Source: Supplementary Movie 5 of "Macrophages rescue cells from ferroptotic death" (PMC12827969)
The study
The authors treat human cancer cell lines with drugs that induce ferroptosis, an iron-dependent form of cell death linked to lipid peroxidation, and test whether adding macrophages affects what happens to the treated cells.

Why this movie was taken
It is the RSL3-only condition, filmed for comparison with RSL3 plus the ferroptosis inhibitor ferrostatin-1 (Movie 6) and RSL3 plus macrophages (Movie 7). BeWo cells (human choriocarcinoma line) were exposed for 1 h to RSL3, an inhibitor of the enzyme GPX4 (500 nM in the general methods), then washed. The caption lists no macrophages or inhibitor. Single panel, IncuCyte live imaging, grey transmitted-light view; no marker is stated for this movie, and any faint coloured specks are unexplained. Printed clock 0 h to 13 h 30 min; time 0 is probably just after the wash. About 13 distinct images, so the interval is roughly an hour. Field 1.75 x 1.29 mm, scale bar 400 µm.

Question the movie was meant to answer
What happens to the shape, attachment and number of BeWo cells over the hours after a short RSL3 exposure, and when do any changes appear?

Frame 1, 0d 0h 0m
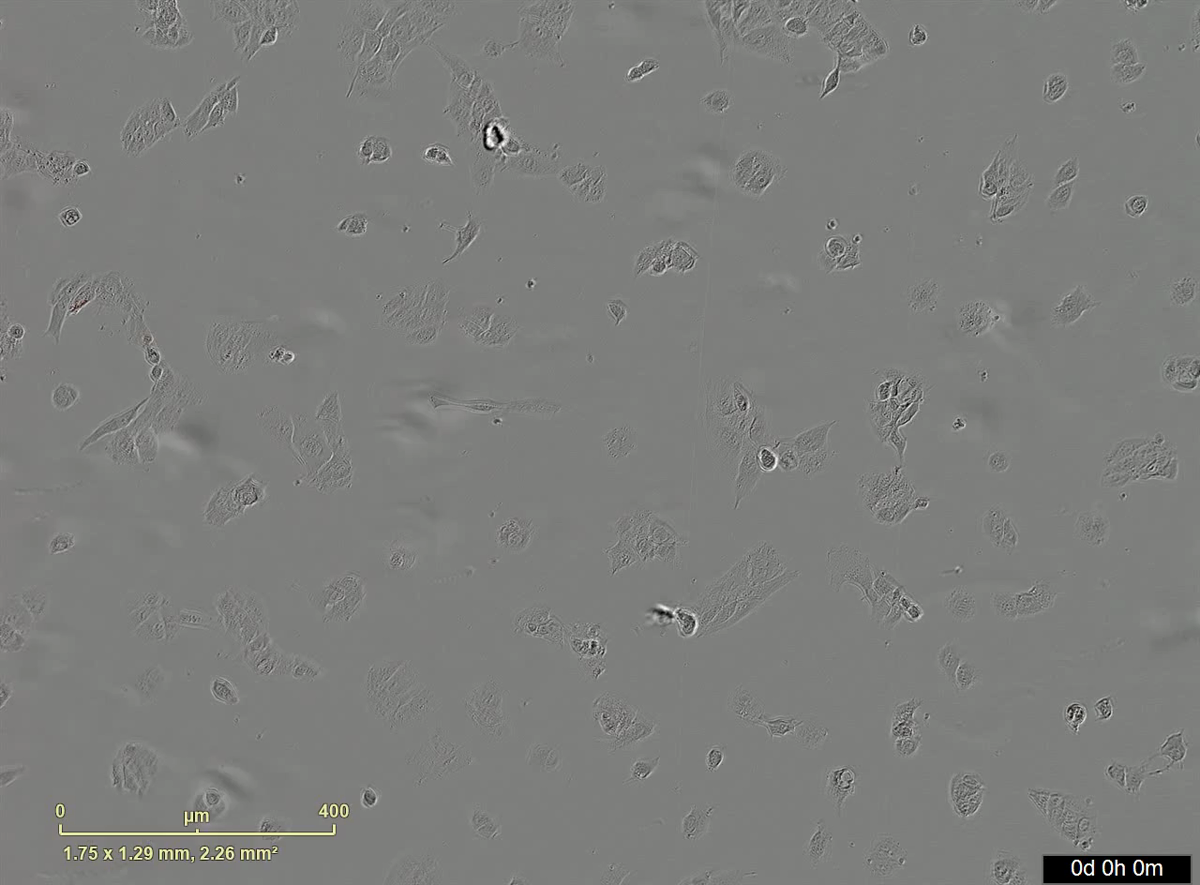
BeWo cells are choriocarcinoma cells of trophoblast origin that grow as adherent epithelial islands, holding to the plastic through integrin adhesions and to each other through cadherin junctions. Their membranes are rich in polyunsaturated phospholipids, which iron-driven chemistry can oxidise. GPX4 normally uses glutathione to reduce these lipid peroxides to harmless alcohols. RSL3 binds GPX4 covalently, so the block probably outlasts the one-hour pulse, and the film asks whether peroxides then build up far enough to breach the plasma membrane. In other cells undergoing ferroptosis, that failure brings swelling, rounding and ballooning; here transmitted light reports only shape and attachment, not peroxidation itself.

At time zero most cells still look structurally intact. They lie thin and spread in small islands with visible cell borders, and a few are spindle-shaped or extend processes, which requires working adhesions and an organised cytoskeleton. A minority are compact and refractile, singly or on island edges; these could be dividing, loosely attached, or already injured, and one frame cannot separate those options. The culture is sparse, with wide bare areas, but with no pre-drug image this cannot be called cell loss. If lipid damage has begun, it has not yet collapsed most cells' shape.

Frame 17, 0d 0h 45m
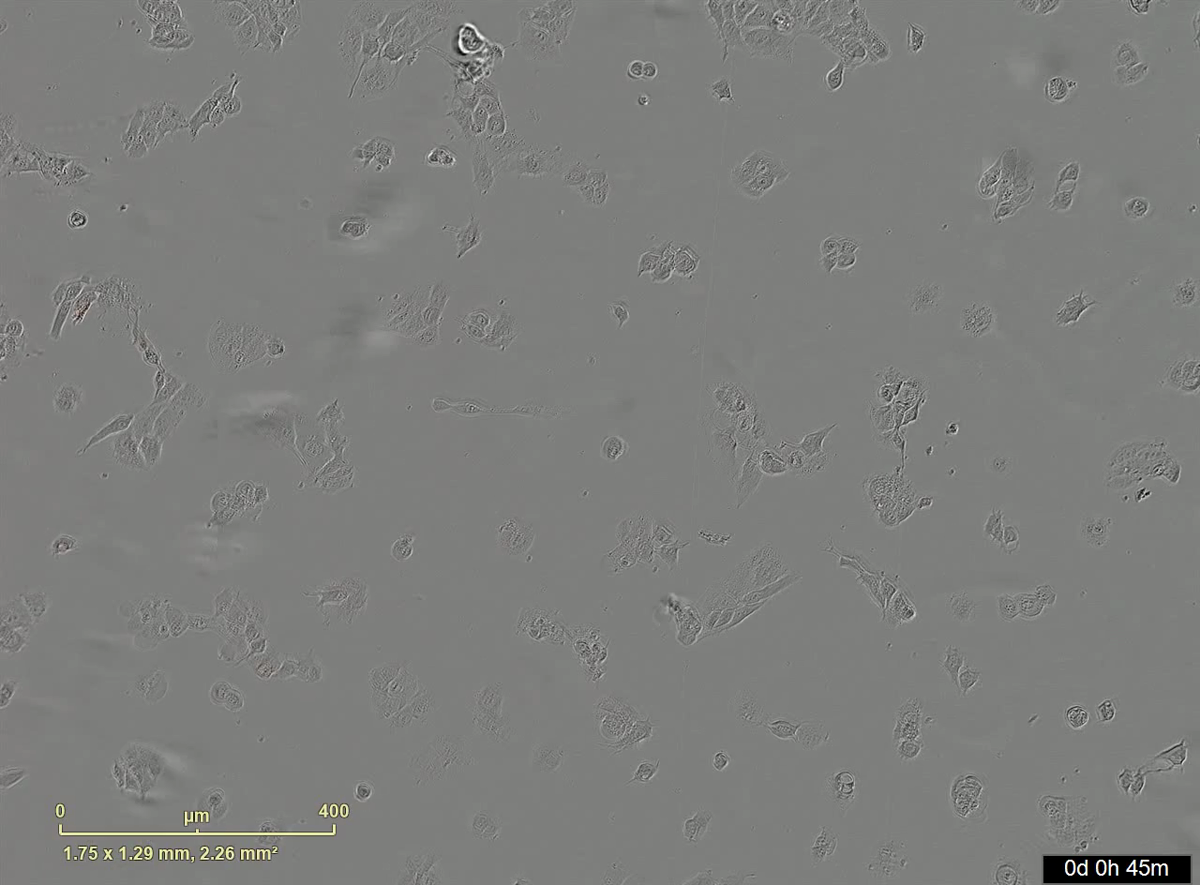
Most BeWo cells are still attached 45 minutes on, but the first membrane bubbles are already forming, so some cells have probably begun to lose control of their surface. In the lower-left island, smooth, empty-looking domes now bulge from edges that were flat at time zero, and the flat cell just below it carries a similar pale rim. A compact island near the lower right and the small island below the left-hand chain also show faint curved rims. In other cells undergoing ferroptosis, lipid peroxides open ion channels, water follows, and blebs and balloons appear before the membrane ruptures (PMC10987646); that is probably starting here, though peroxidation is not measured.

Elsewhere cells are drawing in. One broad, flat island has become a lobed row of rounder cells, the spindle cell above the centre has thickened around its nucleus, and the branched cell near it has shortened its long process. A flat single cell near the middle has become small, round and refractile. Contraction after washing, motility or, for the single cell, mitosis could explain these.

The change is not one-way: a bright compact pair beside a spread island is less refractile, with a cell flattened against that island's edge. I see no wholesale detachment.

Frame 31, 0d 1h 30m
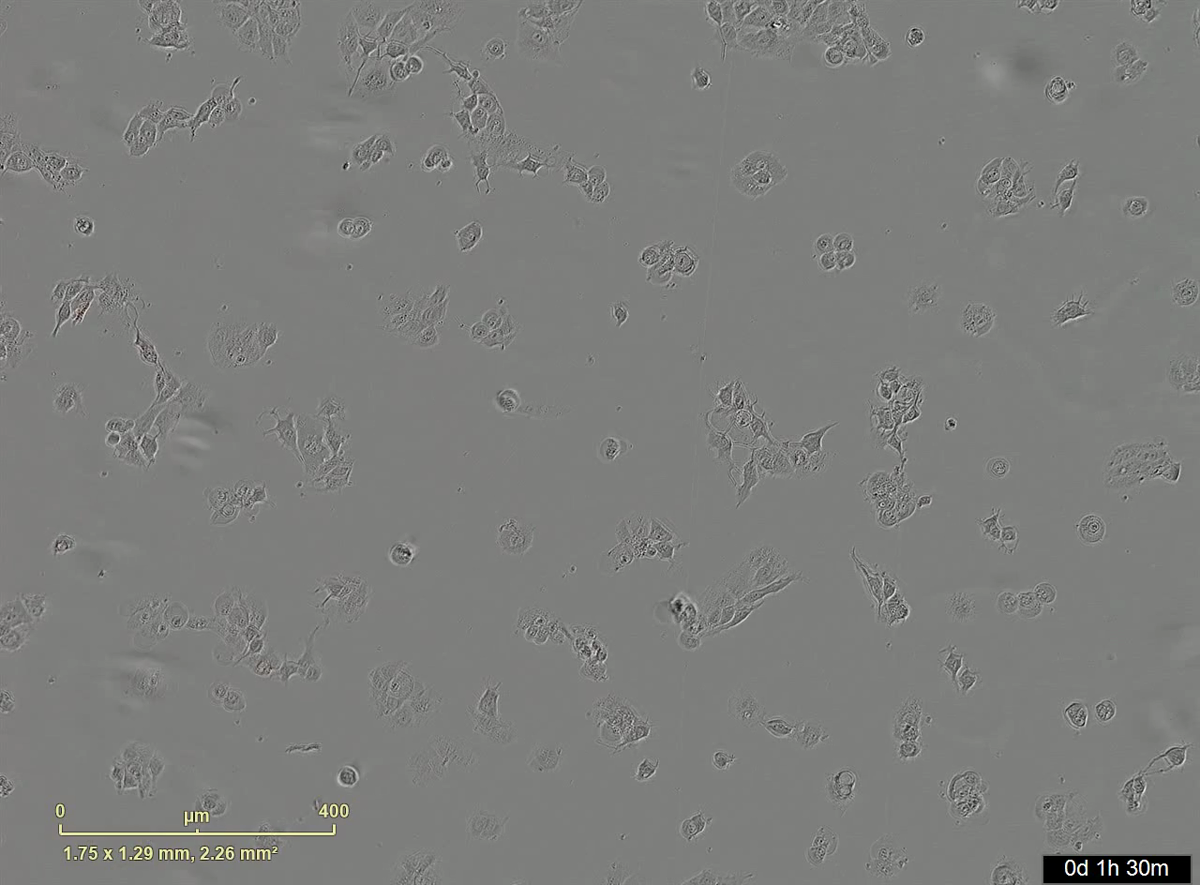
More BeWo cells are now swelling or pulling in their edges, and in some the two go together, so injury is ahead of what retraction alone would suggest. In the lower-left island one cell has become a clear dome about 35 µm across with its nucleus and granules pushed to the base. A tight four-cell island and a row of three have turned from angular, spread cells into smooth, separate spheres, and a four-cell cluster to the right of the upper-left pair carries clear blebs. Smooth domes with displaced contents fit water entry as ion control fails better than contraction after washing, though rupture is not shown and nothing here reports peroxidation.

The long bipolar cell near the centre has collapsed into a refractile sphere, leaving the thin, flat cell that lay in line with it. A spindle cell on the left-hand chain has given way to compact round bodies. Other islands show stellate cells with thin, probably retraction-fibre, processes; these are contracting without obvious bubbles.

Neighbours rounding together makes mitosis unlikely as the general cause. Several islands, including the elongated one right of centre, stay spread, so the response is uneven. I see no wholesale detachment yet.

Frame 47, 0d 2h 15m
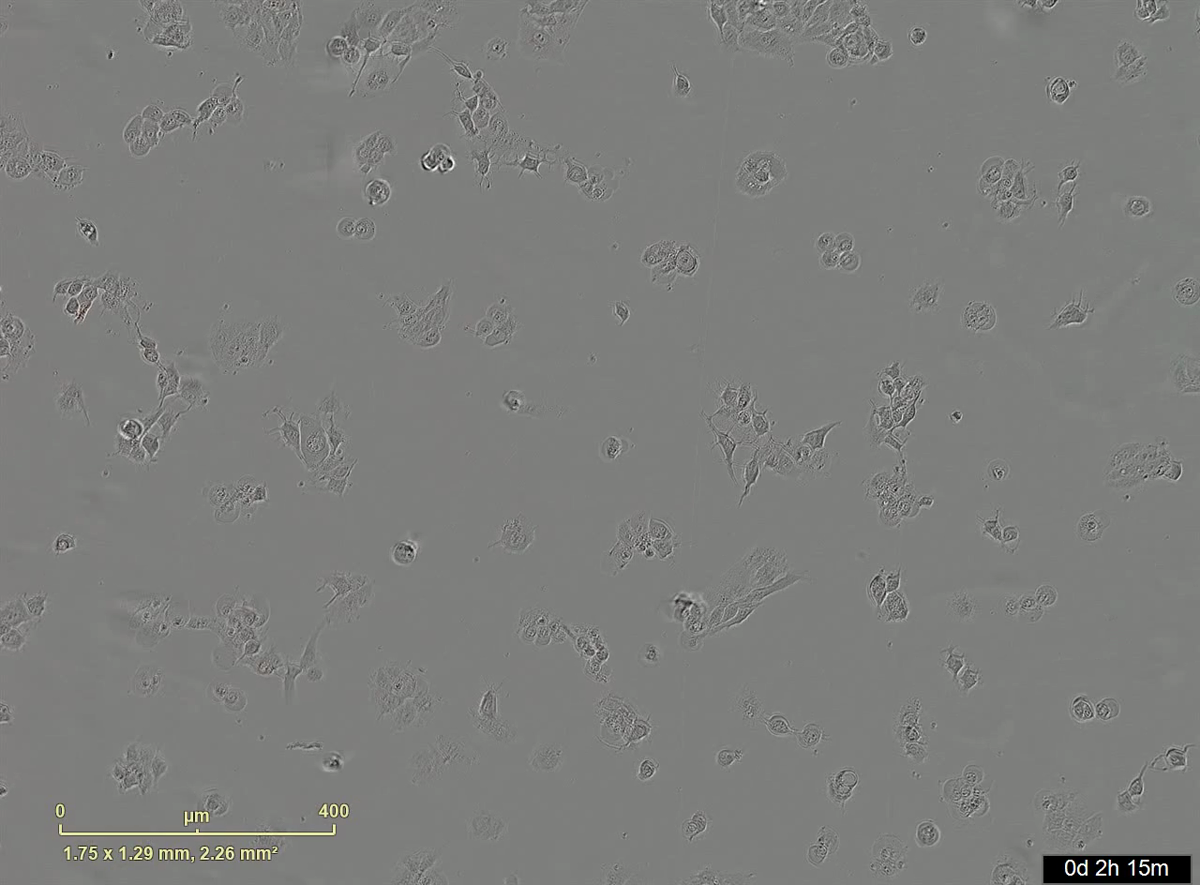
Ballooning is now established in several BeWo islands while other cells are still extending processes, so the population is already splitting. In the lower-left island three or more clear domes with pale rims stand over condensed granular cores, a compact island near the lower right has opened into petal-like bubbles, and the smooth pair near the upper left has become two rounded, pale-rimmed cells. The tight four-cell island and the row of three remain as swollen spheres. Ion imbalance and water entry across a damaged membrane probably drive this, with the membrane lifting off its cortex.

Other cells behave quite differently. The spindle cluster right of centre has lost its long process and become compact, but a lone cell beside the left-hand chain has grown a tapered tail, and a cell at the end of the ballooning lower-left island has stretched a process across bare plastic. Such extension implies working actin and adhesions, and probably enough ATP and membrane integrity to support them, even next to failing neighbours. Cells may differ in iron or antioxidant reserve.

A large refractile body now sits on the chain's lower cluster, and another has appeared above the upper-left pair, probably having drifted in. I see no wholesale loss yet.

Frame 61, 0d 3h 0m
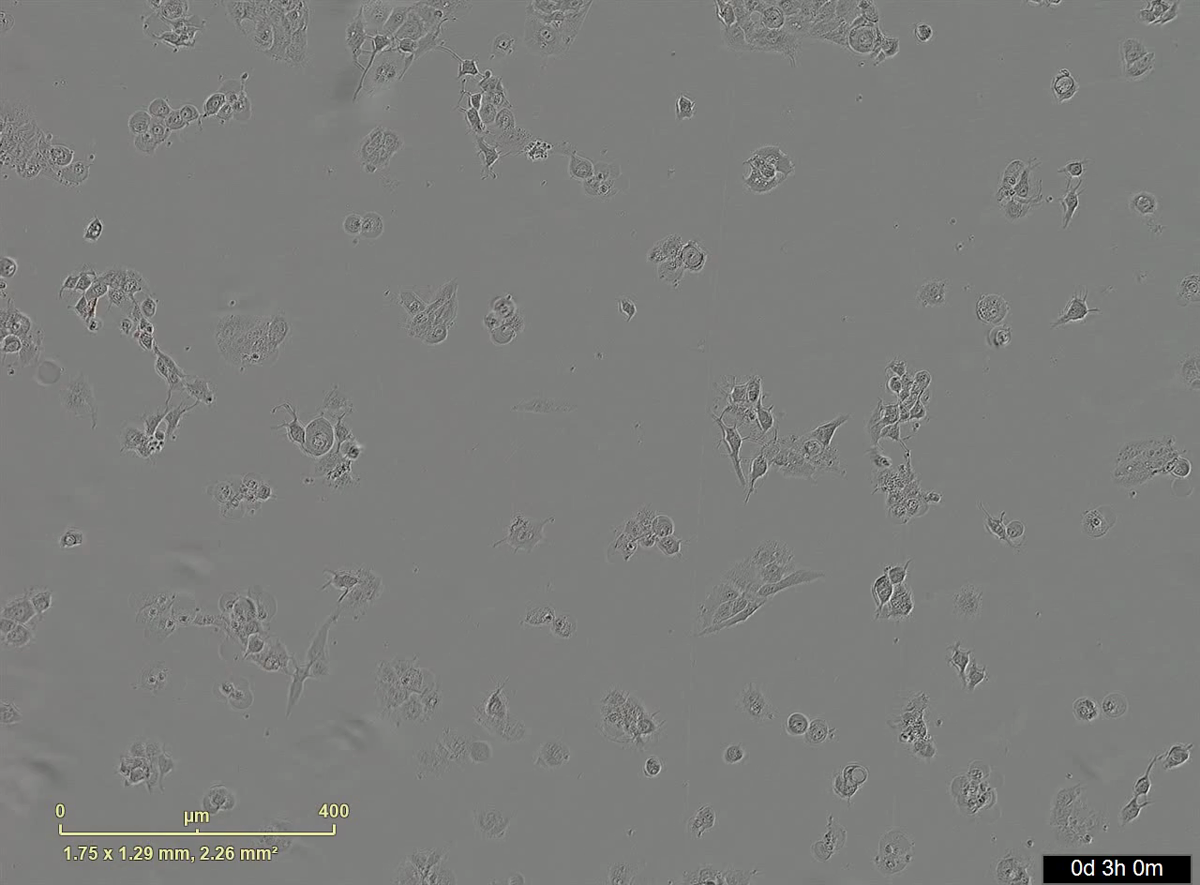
Swollen BeWo cells are now coming off the plastic, some of them as whole groups. The tight four-cell island and the row of three, both swollen to smooth spheres in the previous image, have vanished without residue, and the sphere left by the bipolar cell near the centre has gone while its flat neighbour stays. Those seven grouped cells had been spread and attached at time zero, so their loss probably reflects adhesions giving way after swelling, although bursting or being carried off between images cannot be excluded. Several isolated refractile bodies and a beaded cluster beside the elongated island have also left; these were probably loosely held from the start.

Other ballooned cells stay put: the upper-left pair now has pale rims around condensed cores, and the lower-left domes persist. The refractile body on the left-hand chain's lower cluster has been replaced by dark beads, and a cell on the upper chain has become beaded too, which fits vigorous blebbing better than completed mitosis. In the island right of the left-hand chain, a large cell has drawn into a smooth oval about 45 by 55 µm as its lower neighbours become granular; that could be early swelling or retraction.

A pale, featureless disc near the left edge may be a ghost or a floater. Spindle cells and the elongated island right of centre stay spread.

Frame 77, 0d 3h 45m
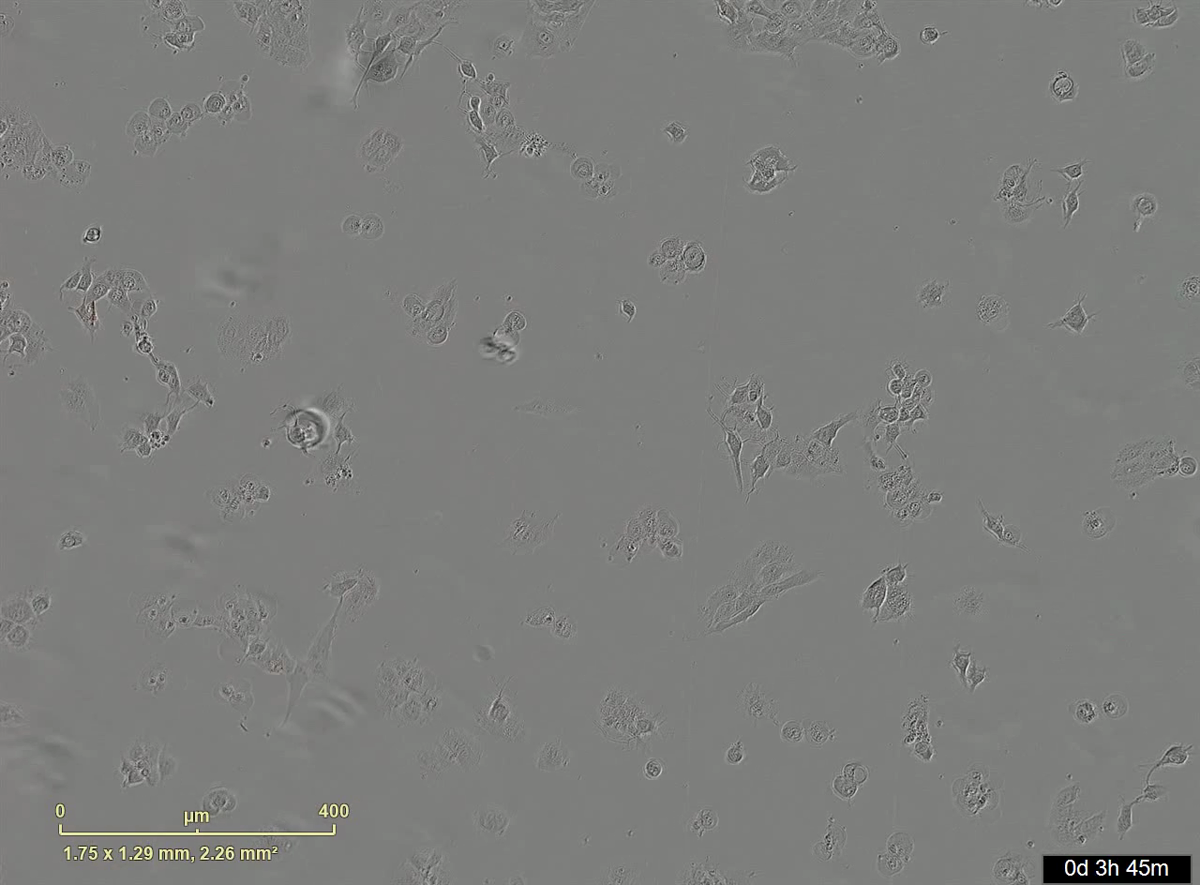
Swelling is now lifting individual BeWo cells, while most of the population stays attached. The smooth oval cell beside the left-hand chain has become a thick, strongly refractile sphere about 60 µm across that rises above the focal plane and overlies its branched neighbour, whose dark body and thin processes still show at the sphere's edge. That strengthens the case for swelling, probably water entry as peroxidised membranes lose ion control, though defocus exaggerates its size. In the compact four-cell island to its right, two cells have blurred as they lift away, one has become a clear bubble, and the upper one still holds.

Cells already ballooned keep their pale rims and condensed cores: the upper-left pair and the lower-left domes barely change, and most cells of the short chain near the upper left now have rounded, smooth outlines. Swollen cells can therefore stay on the plastic as well as leave it.

The pale disc near the left edge has gone, so it was probably a floater. The dark beads on the chain persist. Elsewhere, some isolated rounded cells have grown tails and the spindle cells remain stretched, showing that many still have working adhesions and cytoskeleton.

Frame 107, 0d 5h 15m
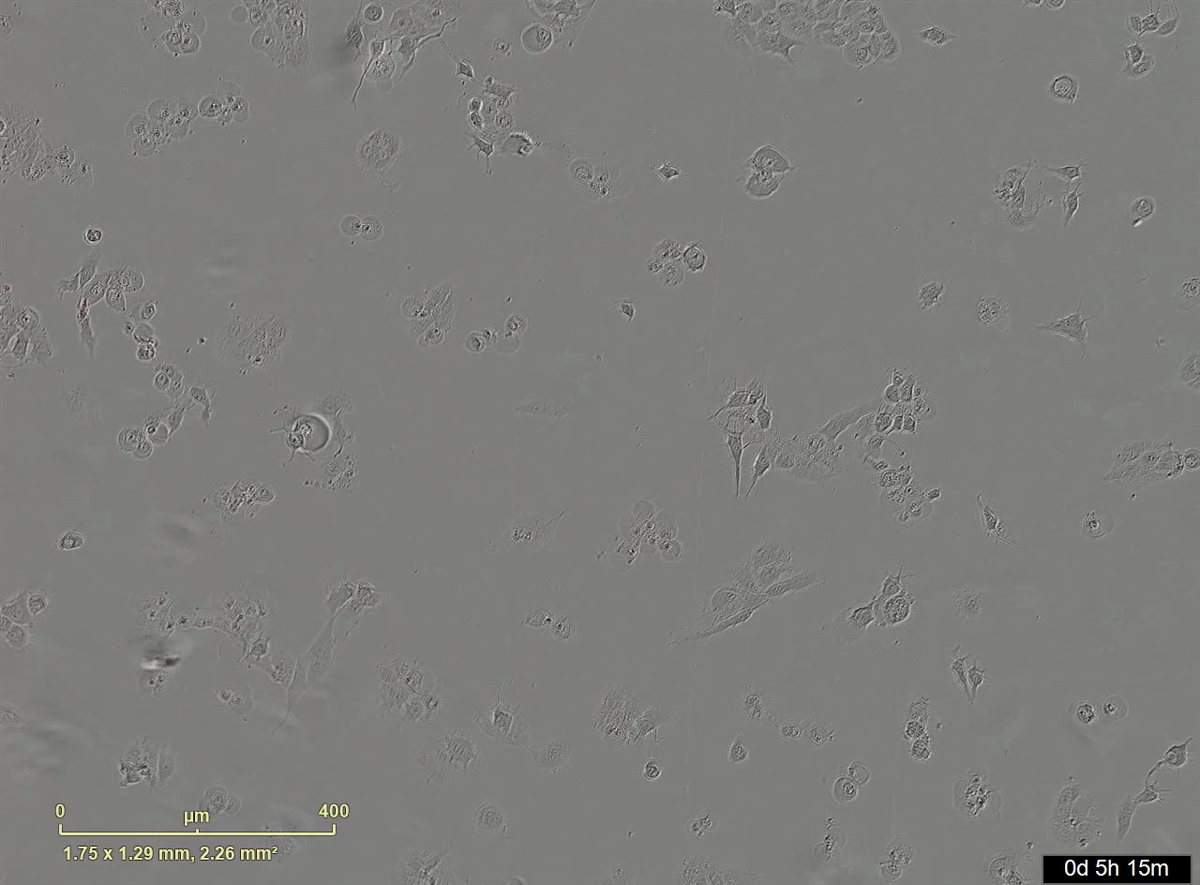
Ballooning has now reached BeWo islands across the whole field, although many spread cells remain. Between the centre and the elongated island, a five-cell island has opened into pale domes around condensed cores; most cells of the upper-left chain wear the same rims. The sphere beside the left-hand chain has cleared into a smooth bubble about 55 µm across with granular contents pushed to one side, lying against a separate spiky cell. In ferroptotic cells elsewhere, lipid damage impairs ion control and the cell swells and balloons (PMC10987646); that is probably happening here, though peroxidation is not measured and rupture is not visible.

In the four-cell island right of that bubble, the pair that had lifted has settled to one side as compact bodies beside an almost empty bubble, so the cells had partly peeled off. Several left-hand chain cells have meanwhile lost their elongated shapes, and small clear blebs border some of them, suggesting local spread or independent failure of similarly vulnerable neighbours.

Other cells resist: a spindle cell right of centre now bridges toward the adjoining cluster, and the elongated island has stretched a tail. A cell on the upper chain that was beaded earlier now has a ragged, ruffled edge, which could be respreading or continued blebbing.

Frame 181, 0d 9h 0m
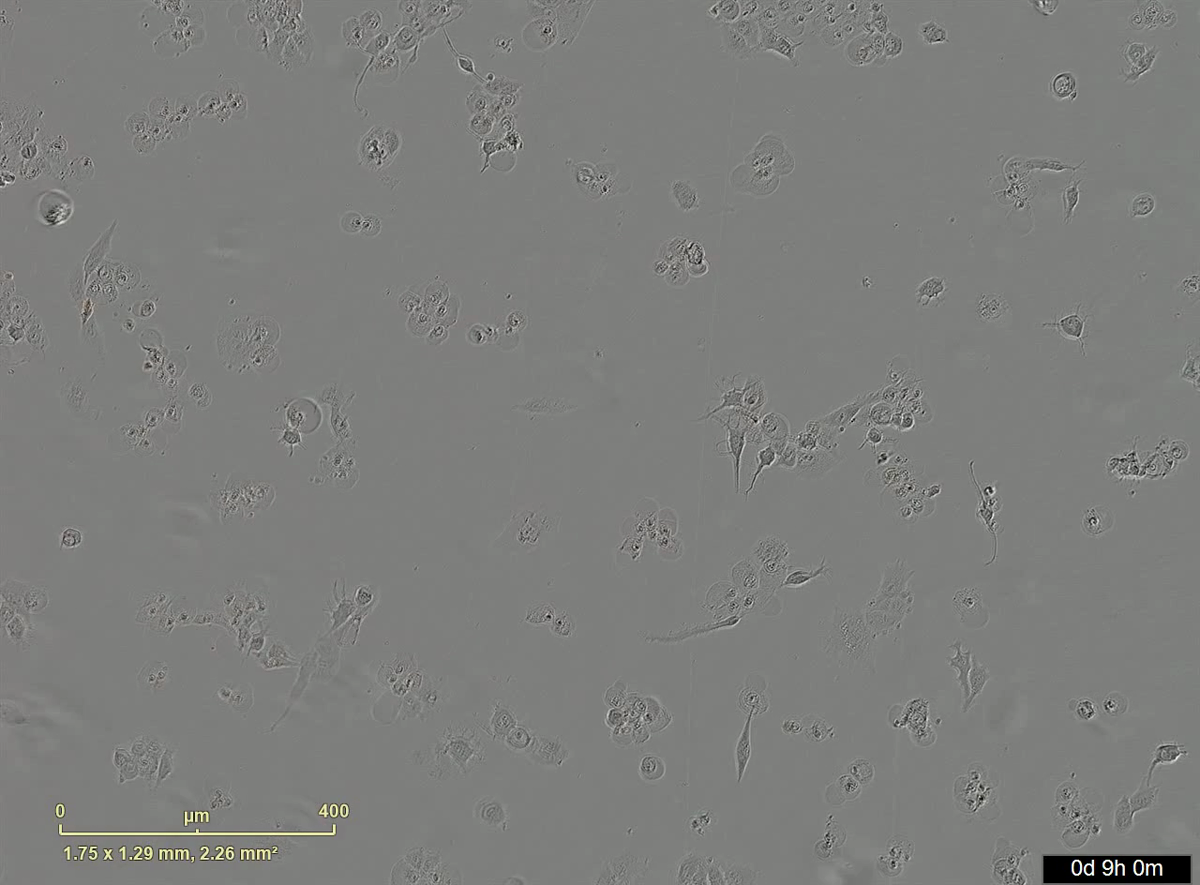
Ballooning is now taking most of the BeWo islands that were still spread at 5 h 15 min, so resistance is becoming the exception. In the left-hand chain, the lower cells still had distinct bodies at 6 h, but by 6 h 45 min most had collapsed to granular cores within faint outlines. The elongated island right of centre has broken into rounded, bubble-edged cells, and the three-lobed island well above it wears broad, pale blisters. Lipid peroxidation probably lets ions and water in while the cytoskeleton loses its grip on the membrane. Near-synchronous failure of neighbours suggests propagation, which in other cells runs through membrane contacts (PMC11947162), but shared vulnerability could explain it too.

Many remnants stay on the plastic, so attachment alone overestimates survival. Not all do: in the small group right of the elongated island, one cell blebbed, rounded into a smooth sphere by 6 h, swelled further and had gone by 9 h, probably detached. The large bubble beside the left-hand chain has persisted with its spiky neighbour.

Some cells still resist: one below the elongated island has stretched into a spindle, another to its right has grown long processes, and a pair near the upper right keeps thin extensions, implying working actin and adhesions.

